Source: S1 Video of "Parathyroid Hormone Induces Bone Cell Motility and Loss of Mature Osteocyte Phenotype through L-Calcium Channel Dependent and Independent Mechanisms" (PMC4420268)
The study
The authors treat cultured mouse osteoblast/osteocyte-lineage cells with PTH and examine gene expression and the cells themselves, using live imaging and drugs acting on signalling pathways.

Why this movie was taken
It compares mature IDG-SW3 cultures with and without PTH. IDG-SW3 is a conditionally immortalised mouse line that differentiates from osteoblast to osteocyte-like cells in a mineralising culture; these were differentiated for 28 days. Green is GFP under the Dmp1 promoter, marking cells of the osteocyte lineage; red is alizarin red (0.5 µg/ml), a vital stain for calcium that shows mineral. Left panel: control, PBS vehicle. Right panel: 50 nM PTH 1–34. Widefield epifluorescence, 10x objective, one frame every 30 min; the printed clock runs from 0.0 to 63.5 h. Scale bar 100 µm. According to the methods, each frame is a best-focus image from 5–7 optical planes, and GFP movies were intensity-normalised, so green brightness over time is not a measure of expression.

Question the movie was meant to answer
Over about two and a half days, how do the GFP-positive cells look and behave with PTH compared with vehicle, and do all cells behave alike?

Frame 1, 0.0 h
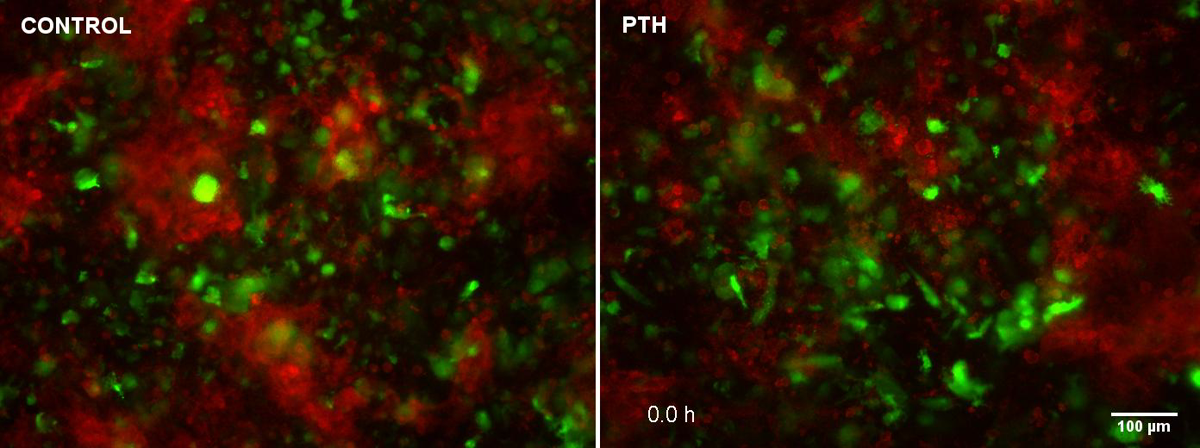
These cultures model bone tissue as osteoblasts become osteocytes. Over 28 days, IDG-SW3 cells lay down collagenous matrix, mineralise it and become embedded. Cells of the osteocyte lineage switch on Dmp1 and so carry GFP, while alizarin red binds calcium in the mineral. In bone, osteocytes settle in lacunae and reach each other through dendrites. PTH acts on such cells through PTH1R, mainly via Gs, cAMP and PKA, and from other work it represses the osteocyte gene Sost. The experiment asks whether 50 nM PTH also changes how these mature cells look and behave, and whether all of them respond.

Both cultures start mature but mixed. Dmp1-GFP cells lie in and between patchy mineral deposits, some sharp and others blurred because they sit at different depths in a thick layer. Most control cells are compact, a few with short projections. The PTH culture also has compact and ragged cells, but a group in a mineral-poor area is already spindle-shaped. One frame cannot show whether this is local variation or an early response, so elongation must be judged against this baseline. Cell-sized alizarin rings there may be mineral around cell bodies. GFP-negative cells, if present, go unseen, and motility cannot be judged yet.

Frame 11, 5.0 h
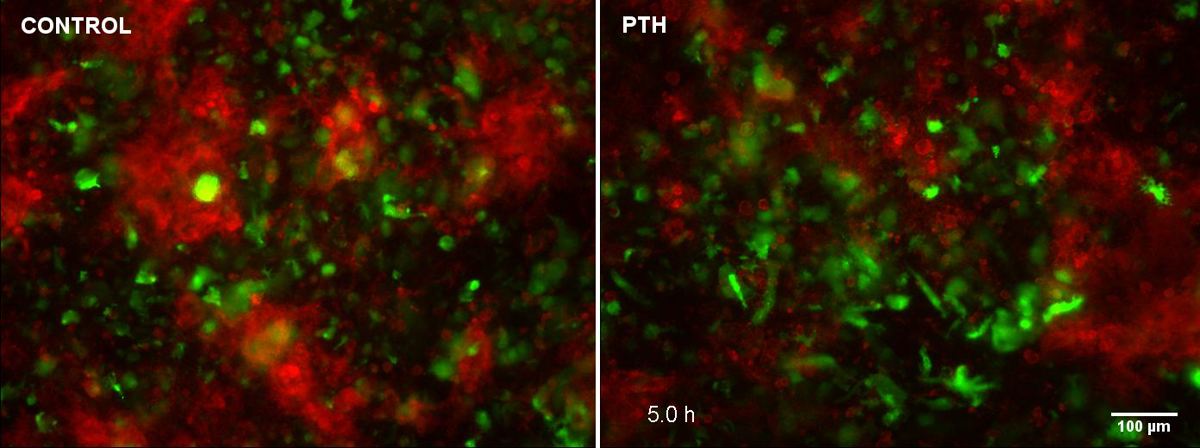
A few PTH-treated cells are starting to remodel, while most Dmp1-GFP cells in both cultures hold their position and shape. In the mineral-poor area of the PTH culture, a compact, lobed cell stays much the same until about 3.5 h, then spreads into a star with several projections by 5 h. Some spindle-shaped neighbours also look slightly longer. Compact and ragged cells next to or within mineral barely change, so any response is selective so far, perhaps because stiff matrix confines cells or because PTH1R levels differ.

Protrusion over one to two hours requires actin rearrangement and new adhesions. PTH1R-driven cAMP/PKA signalling could promote this, and there is also time for new transcription, but neither is shown here. Control cells are not inert: one elongated cell shortens from about 60 to 50 µm by 1.5 h, then spreads back into a tapered wedge by 5 h. One spreading cell therefore cannot establish a PTH effect. Mineral patches keep their layout in both cultures.

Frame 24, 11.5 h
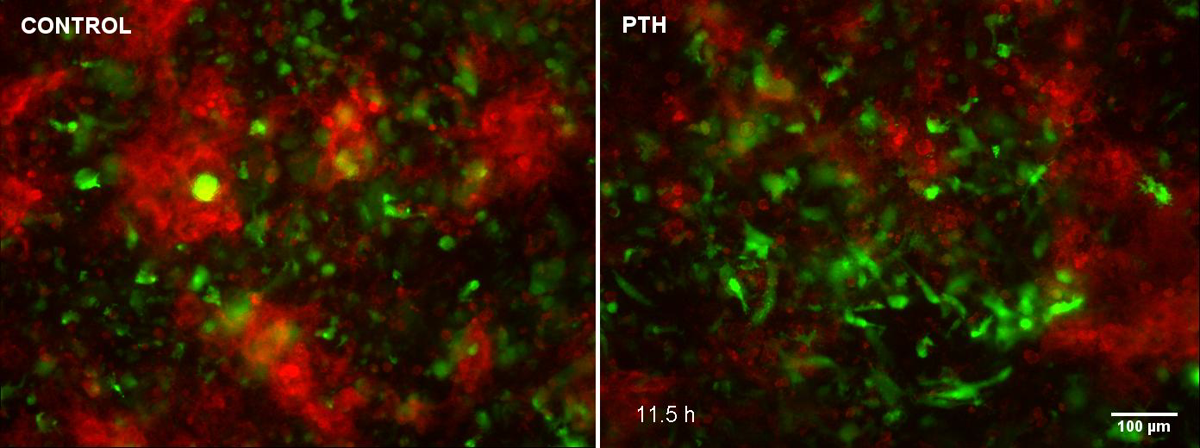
PTH-treated cells in and around the mineral-poor area are now changing shape along several routes. The star-shaped cell draws in most of its arms and becomes a long, polarised spindle, mainly after 8 h, lengthening from roughly 90 to 140 µm. A forked neighbour sends out a process, and a cell farther toward the left edge of the culture spreads into an angular form with pointed corners. Not every change is elongation: a small slender cell shows a thin process at 9.5 h, then loses it and curls up by 10.5 h.

Going from many arms to one axis suggests that protrusion is becoming confined to the ends while the sides retract, probably through local actin assembly and actomyosin contraction. These cells reshape more than they travel, so directed migration is not yet evident. Cells in dense mineral, including the ragged one, barely change, and most control cells keep their form. This strengthens the case for a selective PTH response, although the cultures differed from the start.

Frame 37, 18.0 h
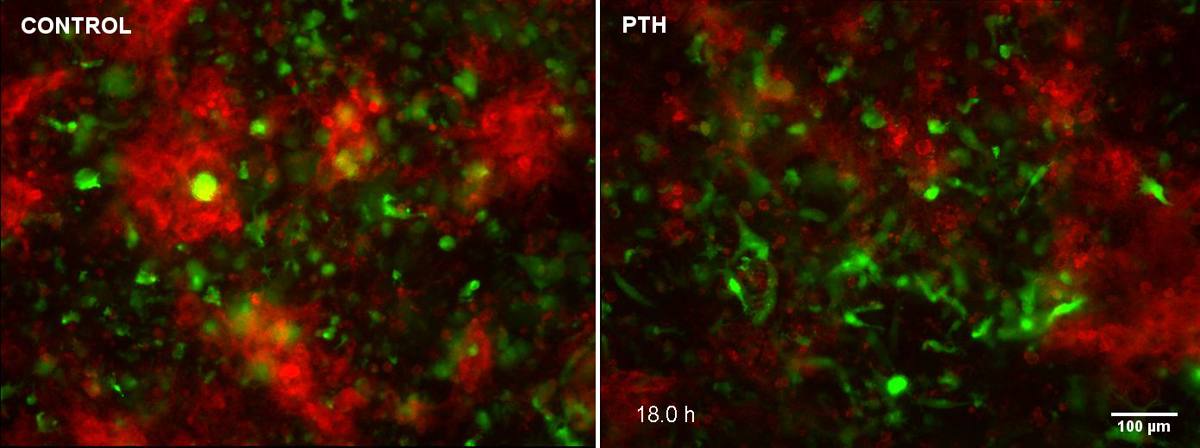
The PTH-treated cells keep reshaping, and the changes prove reversible. The long spindle in the mineral-poor area stretches further, to roughly 190 µm by 15 h. From about 15.5 h it gives up its far end and draws itself back, its body travelling about 115 µm toward the opposite end by 17 h and becoming a compact ball by 18 h. It has probably released its leading adhesions and been pulled back by actomyosin contraction. Mitotic rounding, detachment or early death could end in a similar ball; two daughters, re-spreading or fragmentation would tell them apart.

Other cells follow different courses. The curled slender cell re-extends with a thin process, and a compact cell shifts about 25 µm toward neighbouring spindles between 13 and 15 h, a first hint of short-range movement. The ragged cell in dense mineral draws in its lobes and becomes a tapered wedge by 16 h, so mineral does not fully prevent remodelling. Control cells largely keep their shapes and positions, strengthening the link to PTH.

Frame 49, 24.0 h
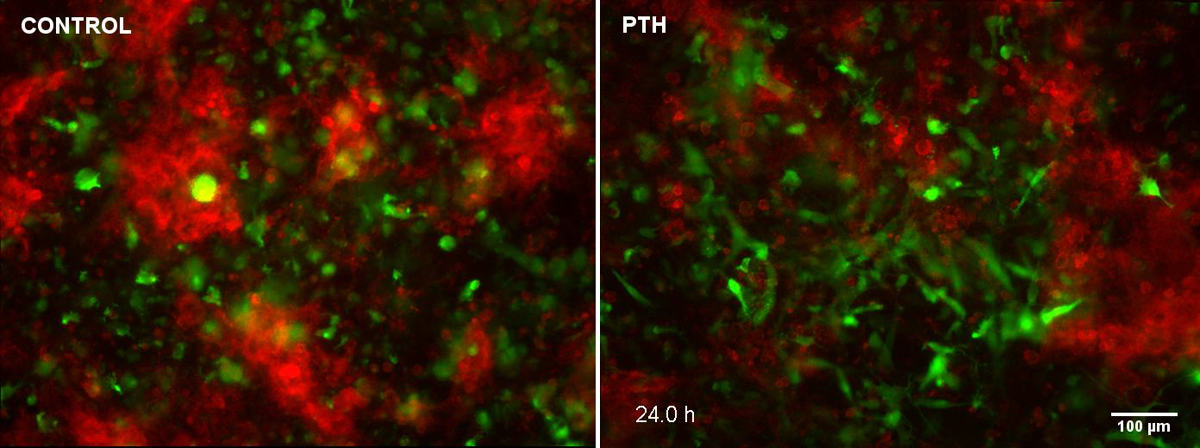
The PTH-treated ball was a living cell: it stays round from about 18 to 22 h, shifting nearly 40 µm, almost all between 19 and 20 h, then begins spreading by 22.5 h and has several arms by 24 h. Re-spreading argues against death or permanent detachment. Mitosis usually keeps cells round for less time, and no two daughters separate clearly, though a neighbour overlaps it. The cell has probably lost most of its adhesions, then rebuilt them along with actin protrusions.

The response now involves more cells. Broad, faint spindles emerge across the mineral-poor area from about 20 h, and one near the mineral edge appears to shift its body roughly 60 µm away from it, mostly after 21.5 h, better evidence of migration. Some may be Dmp1-GFP cells leaving other depths; focus selection and normalisation could also reveal dim cells. Several bright spindles and mineral-embedded cells barely move.

Most control cells hold their layout, but two faint, out-of-focus ones do not: one stretches out of a cluster to over 100 µm by 23 h, and another drifts about 45 µm beside mineral. Such movement therefore occurs without PTH, only less often.

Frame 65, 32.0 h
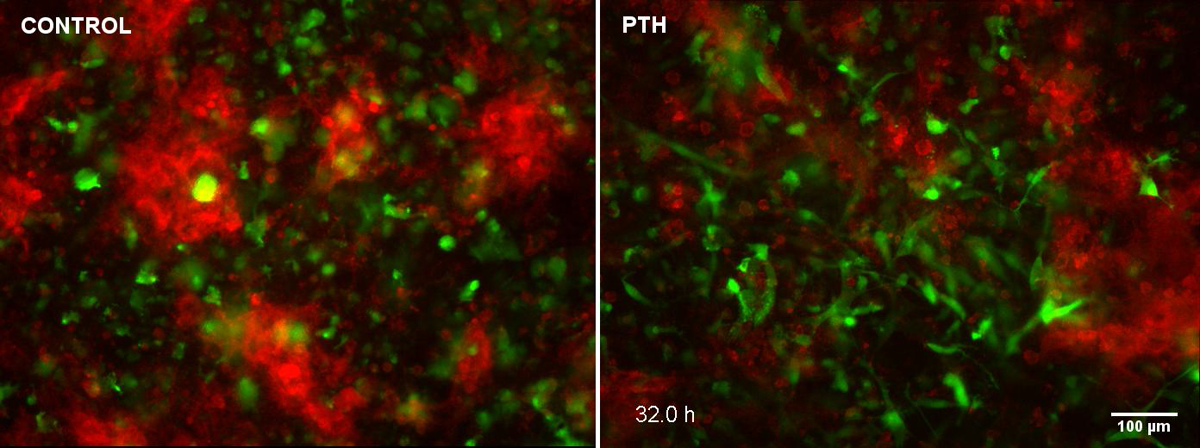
Individual PTH-treated cells now go through repeated cycles of losing and rebuilding adhesions. The star-shaped cell narrows by 26.5 h, moves about 70 µm by 29.5 h, mostly before 28 h, rounds up again and lengthens by 32 h. Its departure reveals that the overlapping neighbour is a separate slender cell, still holding a long, fine, branching process, so division remains unsupported. Probably actomyosin contraction pulls weakly attached cells in, and new actin protrusion re-spreads them.

A broad cell that had stayed beside the mineral edge from the start now shifts its body 35–40 µm toward the bright spindle there, while a narrowing extension still reaches into the mineral-poor area, which suggests exploratory motility. Another cell stretches a long process along that edge. The wedge-shaped cell in dense mineral thins its tail to a thread after 30.5 h with the tip still in place, so embedded cells can still remodel. Other compact PTH-treated cells barely change.

Most control cells hold position. The one that stretched from its cluster, however, detaches by 24.5 h and spreads into an angular cell roughly 60 µm away, and the drifting one turns back about 40 µm; PTH seems to increase a low existing plasticity.

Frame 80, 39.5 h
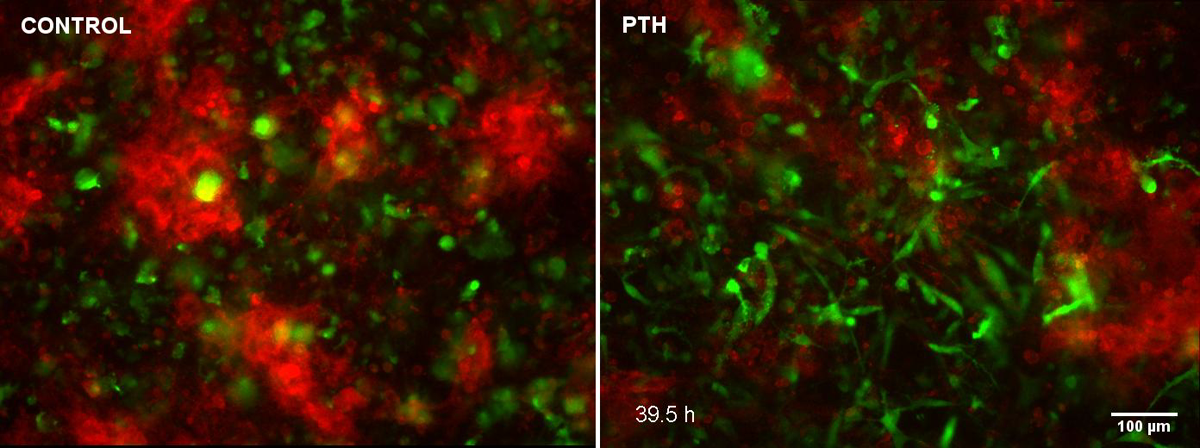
PTH-treated cells are now relocating as well as reshaping, by pulling in one end and re-attaching elsewhere. The broad cell at the mineral edge withdraws its long extension from the mineral-poor area between 33 and 34.5 h. A body then slips out from behind the bright spindle along the mineral edge, rounds up about 80 µm away by 36 h and spreads over mineral by 39.5 h. This is probably the same cell, though overlap with a second cell emerging at the spindle's other end leaves it uncertain. Detachment, actomyosin contraction and renewed adhesion probably drive this.

The star-shaped cell straightens and travels about 60 µm by 36 h, then stops as a short spindle, the clearest short-range migration so far. Rounding also spreads to another area: a large cell among mineral deposits contracts into a ball by 37.5 h and re-spreads by 39.5 h, with no sign of two daughters. The wedge-shaped cell in dense mineral thickens its tail, then loses it by 36.5 h and rounds up. Several spindles nearby stay anchored.

Most vehicle-treated cells hold their layout, although one compact cell beside a mineral patch becomes rounder and looks larger, by swelling or changing depth. Mineral patches persist in both cultures.

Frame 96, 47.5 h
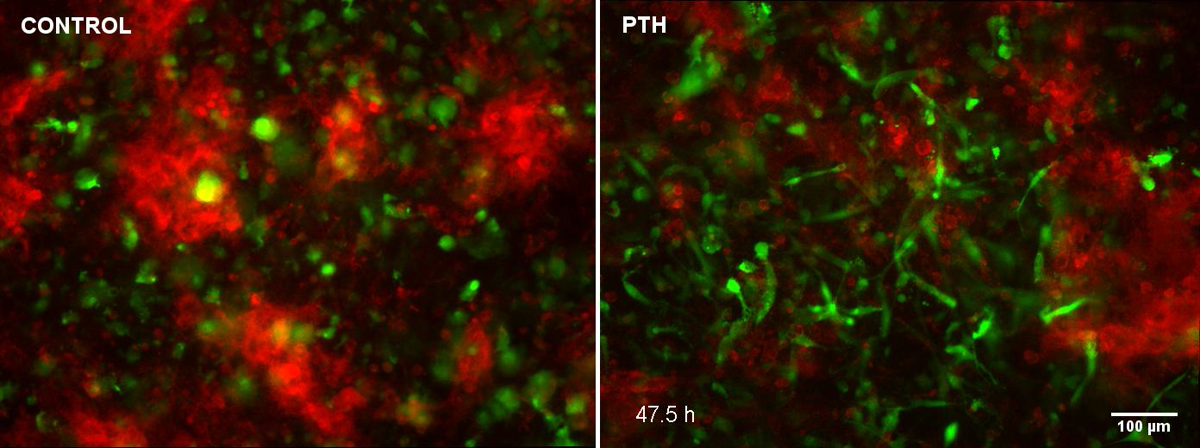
PTH-treated cells keep entering the response at different times: one that had been compact now becomes polarised more than 40 h into the movie. This ragged Dmp1-GFP cell beside the mineral-poor area is unchanged at 42 h, has a faint process by 43.5 h, and by 45 h holds one about 70 µm long with a swollen tip. Actin assembly and new tip adhesions probably drive this fast outgrowth. Compactness therefore did not mean unresponsiveness; the delay might reflect matrix confinement or cell state.

A large, out-of-focus cell among mineral deposits shifts roughly 80 µm, mostly before 43.5 h, then narrows, so migration extends beyond the mineral-poor area. Along the mineral edge, a spindle emerges beyond the anchored bright one from about 45 h, possibly the broad cell that had gathered there. Retraction continues too: a cell in dense mineral pulls in its long process after 46 h.

Several PTH-treated cells still barely move, and vehicle-treated cells largely hold their layout, so the response remains PTH-associated but uneven.

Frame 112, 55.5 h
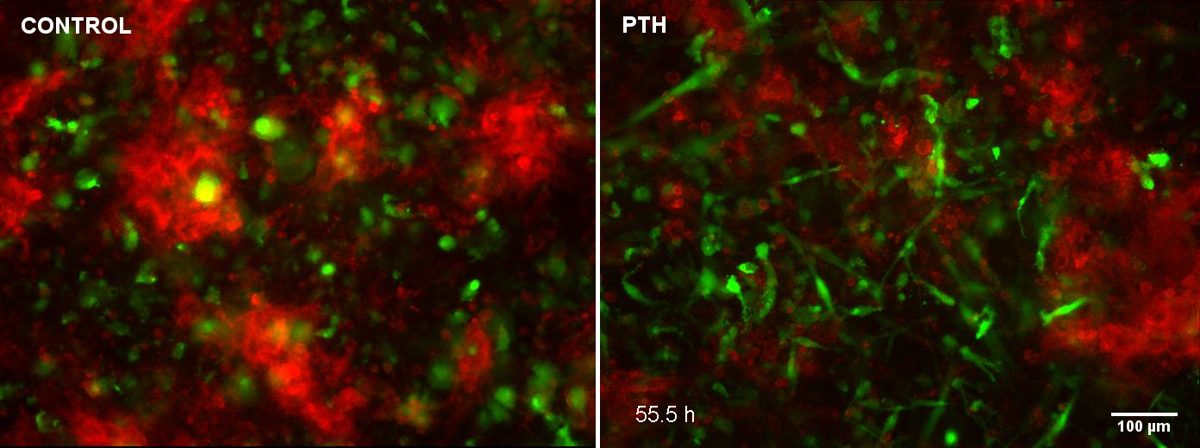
PTH-treated cells are still migrating and polarising after more than two days, so the response is sustained. The large cell among the mineral deposits stretches from roughly 130 to 190 µm, with most of the outgrowth done by 53 h. Its front probably advances by actin assembly and new adhesions while its rear stays attached. The spindle that had emerged at the mineral edge moves about 120 µm into the mineral-poor area, some 80 µm of it before 50.5 h, then pauses and advances again after 54 h. Its early rate, about 25 µm/h, far exceeds the 0.7 µm/h average reported for Dmp1-lineage cells in mineralising calvarial cultures (PMC6759523). It had overlapped mineral, though whether it was truly embedded is unclear. The cell in dense mineral that pulled in its process instead stays compact and in place.

A multi-armed form separates by 51.5 h into a spindle and a slender neighbour, so some arms belonged to another cell. A broad, faint cell spreads through the mineral-poor area at 51.5–54 h, then largely disappears, by narrowing or changing depth. Bright spindles nearby remain anchored. Vehicle-treated cells mostly hold their layout, apart from a few out-of-focus ones that shift, as do the mineral patches in both cultures.

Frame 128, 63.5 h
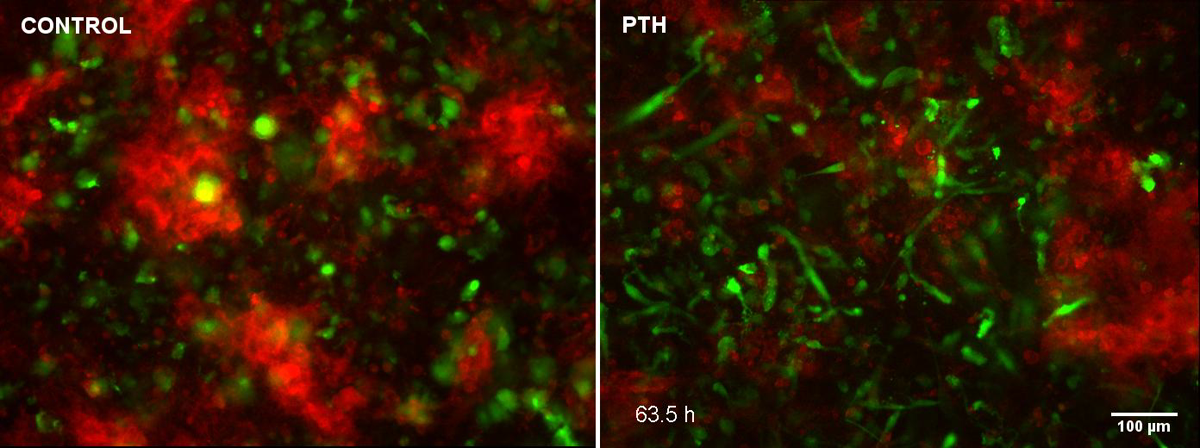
PTH-treated cells are still redistributing their bodies and processes at the end of the recording. A large spindle among mineral deposits shifts its bulk about 80 µm toward one end, mostly after 61 h, leaving a thin trailing process. The cell that polarised late, after 43 h, now passes its body about 60 µm along the process it had built, between 58 and 60 h, leaving a thin tail behind. Actomyosin contraction probably drives the body along a process whose tip stays anchored, so process extension can lead to relocation.

Beside the mineral-poor area, a short spindle becomes continuous with a long process by 61 h, spanning roughly 150 µm. This could be outgrowth or end-to-end overlap with a neighbour. A forked cell there shortens into a compact form and a nearby one loses its long, thin process within half an hour at about 62 h, so elongation remains reversible. The spindle that had left the mineral edge moves out of the field by 62 h.

Several PTH-treated cells remain anchored, while most vehicle-treated cells keep their layout. PTH is therefore associated with sustained but uneven shape change and motility, without obvious mineral loss. Differing receptor levels, maturity or confinement might explain the unevenness.

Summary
IDG-SW3 cells mature within the mineral they lay down, and Dmp1-GFP marks the osteocyte lineage. Most cells were compact at 0 h, although the PTH culture already held some spindles in a mineral-poor area. With PTH, a lobed cell became star-shaped by 5 h and a long spindle by 11.5 h, pulled itself back into a ball by 18 h and began re-spreading at 22–23 h. It later rounded and re-spread again, migrated and settled by 36 h. More cells joined from about 20 h. By 32 h, slender and branched forms were common and some cells were shifting tens of micrometres. By 47.5 h, long cells also lay among mineral deposits, where reshaping continued to 63.5 h. Some cells moved 50–120 µm, sometimes reversing direction, while several stayed anchored.

PTH1R signalling through cAMP/PKA probably promotes actin protrusion, adhesion turnover and actomyosin contraction, but the movie tests none of these. Most vehicle-treated cells kept their place, but a few faint, out-of-focus ones stretched, rounded or moved, one of them roughly 60 µm. Mineral patches kept their layout in both cultures.

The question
The movie answers the question partly: clearly for these two fields, but not for PTH in general. PTH-treated Dmp1-GFP cells become longer, more branched and more motile, whereas vehicle-treated cells largely keep their shape and position. GFP changed appreciably over about 36% of the PTH field but 8% of the control field. Markedly elongated forms rose from about 8% to 17–23% of detected objects with PTH and stayed at or below 5% in control. Comparing 0.0 and 11.5 h shows the early changes; 32.0, 47.5 and 63.5 h show the wider response. PTH-treated cells do not behave alike: some migrate, some reshape in place, some cycle, and a bright spindle at the mineral edge stays anchored. Limits are one field per condition, unequal starting shapes and mineral, and overlapping cells at different depths. Other movies of the study show similar elongation in further PTH-treated cultures, but without a vehicle panel. This movie does not identify the pathway or show whether Dmp1 expression changes.

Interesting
1. Rounding is reversible. One PTH-treated cell stayed round for about four hours, then re-spread, and a large cell among mineral did so within about two, which suggests adhesion turnover rather than death. I am fairly confident of re-spreading, less so of mechanism. Track cells with nuclear, actin and adhesion reporters, and inhibit myosin II or PKA.

2. Cells enter the response at different times. A ragged cell first extended a process at about 43 h, then moved its body along it at 58–60 h, and long cells appeared among mineral later than in the mineral-poor area. Maturity, receptor level or confinement could set the delay. Timing is moderately certain; cause is unknown. Track cells in 3D before and after PTH, then stain for PTH1R and sclerostin, and vary mineralisation.

3. Motility rises without obvious mineral loss. In calvarial cultures, Dmp1-lineage cells slow from 4.8 to 0.7 µm/h as matrix mineralises (PMC6759523), yet one PTH-treated spindle here covered about 80 µm in three hours. Cells may use existing spaces or unmineralised matrix, or partly revert to a less mature, osteoblast-like state, as cells leaving bone chips can (PMC3765403). Patch stability is fairly certain at this resolution; reversion is speculative. Combine confocal collagen and mineral imaging with protease inhibition, lineage tracing and single-cell RNA sequencing.

